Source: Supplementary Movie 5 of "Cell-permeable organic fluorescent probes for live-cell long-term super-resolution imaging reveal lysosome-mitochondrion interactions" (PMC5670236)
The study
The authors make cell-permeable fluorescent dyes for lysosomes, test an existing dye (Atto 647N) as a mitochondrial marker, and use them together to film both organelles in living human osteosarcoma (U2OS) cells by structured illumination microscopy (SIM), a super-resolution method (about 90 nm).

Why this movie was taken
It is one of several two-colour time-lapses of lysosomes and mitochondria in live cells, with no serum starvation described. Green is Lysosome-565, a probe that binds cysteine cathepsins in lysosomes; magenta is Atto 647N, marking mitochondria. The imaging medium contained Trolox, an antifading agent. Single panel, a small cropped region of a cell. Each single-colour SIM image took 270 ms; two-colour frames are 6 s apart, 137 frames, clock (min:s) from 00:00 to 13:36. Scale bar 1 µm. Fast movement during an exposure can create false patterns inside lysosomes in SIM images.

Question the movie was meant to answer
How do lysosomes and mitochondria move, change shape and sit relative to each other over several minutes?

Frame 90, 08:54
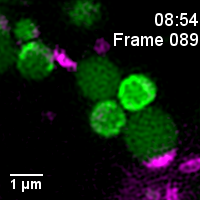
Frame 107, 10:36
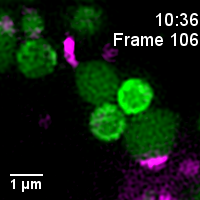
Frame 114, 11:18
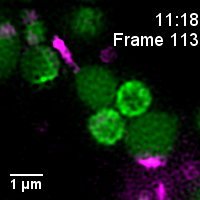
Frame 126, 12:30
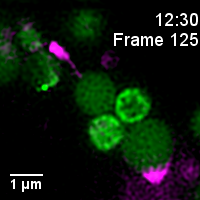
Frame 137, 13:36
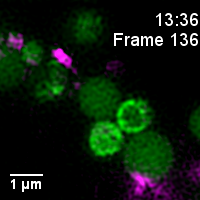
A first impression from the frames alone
Single-step, irreversible loss of luminal label from one lysosome that keeps its diameter and becomes a ring. Seen: this lysosome is bright and filled at 10:48 and is a dimmer ring with a dark, mottled centre by 11:12. The notes place the step in the 6 s between 11:00 and 11:06. It stays about 1.1 µm wide, does not recover, and fades slowly to 13:36. The lysosomes touching it do not dim at the step, so bleaching or refocusing of the whole field is unlikely. Known: light absorbed by lysosomal dyes can permeabilise lysosomes. Inference: soluble probe or probe-bound enzyme escaped through a sudden membrane opening, leaving a membrane-associated or aggregated fraction at the rim. Keeping its volume would mean a pore or rapid resealing rather than collapse. A tilt or z-shift of this one organelle could still mimic part of it.

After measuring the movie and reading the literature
One lysosome suddenly loses contents, keeps its shape
While being filmed, one lysosome in a living cell lost about 40% of the dye signal at its centre within 6 seconds, kept its size and never recovered, while the three lysosomes touching it did not change.

Lysosomes hold soluble enzymes behind one membrane, and here those enzymes carry a covalent dye. Four lysosomes sit in contact for over 13 minutes. Between 11:00 and 11:06 one of the four, the brightest, changes from a filled disc to a ring. Core brightness falls 41% in one frame, about 26 times its usual variation; total signal falls about 28%, an underestimate because the display was clipped beforehand. The three neighbours change by 2.4% or less. Diameter stays near 1.1 um, nothing jumps sideways, and the signal never returns.

What was lost has the profile of a filled sphere; what remains is concentrated at the rim. That fits a soluble pool leaving and a bound or aggregated shell staying. The rim had been brightening for minutes, so the ring was partly unmasked by the step.

The tests that would settle the mechanism are missing: damage reporter, pH sensor, membrane marker, z-stack, raw data and light-dose control. Faint Atto 647N in the same lysosome also drops, by about two thirds, one frame later. It is that signal's largest drop, but only 3.5 SD, the dye sat on one side and was already fading, and a distant speck faded too. I count it as weak support.

I favour a sudden membrane opening in this one lysosome (about 65%, inferred). A private focus shift or fusion with an unseen partner remain. Pore, resealing and escape into cytosol are not shown.

Light is a fair suspect. The probe joins an arginine-rich peptide to Atto 565, and in the nearest paper opened, a TAT-rhodamine conjugate empties individual endosomes within seconds of 560 nm light. But that came with blebbing and cell death, and here Trolox was present and three touching lysosomes survived. No comparable step occurs in 0 of 5 other movies, about 12 lysosomes; by stated powers none reaches this event's exposure, so that absence says little.

Lysosome No. 7, about 3 um away, loses lumen signal at frames 113-116, but its total falls less and a patch brightens, so redistribution is possible.

The paper's Fig. 3d,f shows both changes without remark. Its photostability figure averages 22 lysosomes, with about 100% retained and SD about 20%.

Verdict: a real, single-organelle event, not discussed in the text read, of a known kind; n = 1.

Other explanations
1. Z-shift or tilt of this organelle alone (about 12%). For: single plane; slow core/rim changes in neighbours show some drift. Against: edge and position unchanged, touching neighbours flat at the step, no recovery in 2.5 min.
2. Fusion or exchange with an out-of-plane partner, or departure of a carrier in z (about 12%). For: Movie 1 shows fusion with mixing. Against: no in-plane recipient, no shape change. An unseen partner is not excluded.
3. pH jump or quenching without release (about 7%). Against: loss is not proportional to prior signal. Could itself signal a leak.
4. Photobleaching (about 2%). Against: single-frame step in one organelle; mean Lysosome-565 retention about 100% after 13.5 min in 22 lysosomes.
5. Display or SIM reconstruction artefact (about 2%). Against: lasts 26 frames with stable neighbours. Interior mottling may be SIM motion pattern.
6. Contents clumping onto the rim. Against: rim falls too, 175 to 145; clipping before the step is a caveat.

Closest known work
PMC3056768, OPENED (passages): TMR-labelled TAT acts as a photosensitiser; under 560 nm light, escape from individual endosomes is seen after a few hundred milliseconds and many endosomes empty within seconds, with blebbing and cell death; hydrophobic singlet oxygen quenchers block the lytic effects; R9 works like TAT; activity was tested against hours of endocytic degradation. Same: arginine-rich peptide with a rhodamine dye in an acidic organelle, abrupt release from single organelles under light. Differs: deliberate strong irradiation and many endosomes at once. New here: one lysosome in a cluster, cathepsin-directed covalent probe, at SIM resolution, unchanged diameter and a persistent labelled rim, touching neighbours intact.
Search openings only, not opened: PMC7793540 and PMC4685267 (photochemical internalisation mechanism), PMC7224388 (LLOMe damage, cathepsins in cytosol, recovery), PMC10459729 (acridine orange readout), PMC8972055 (limited cathepsin release).

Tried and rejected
Field-wide bleaching or refocus: neighbours flat. Transfer to a touching lysosome: no gain. Movement or shrinkage: none. Atto 647N as decisive proof: downgraded after testing its position, trend and noise. Simple centroid tracking failed before about frame 90 and was replaced by joint disc fits. The joint fit of No. 7 inflated its radius, so it was measured with separate checked positions. The automatic detector failed its positive control and flagged a step at frame 48 that images and joint fits do not show. Cytosolic puff: not demonstrable.

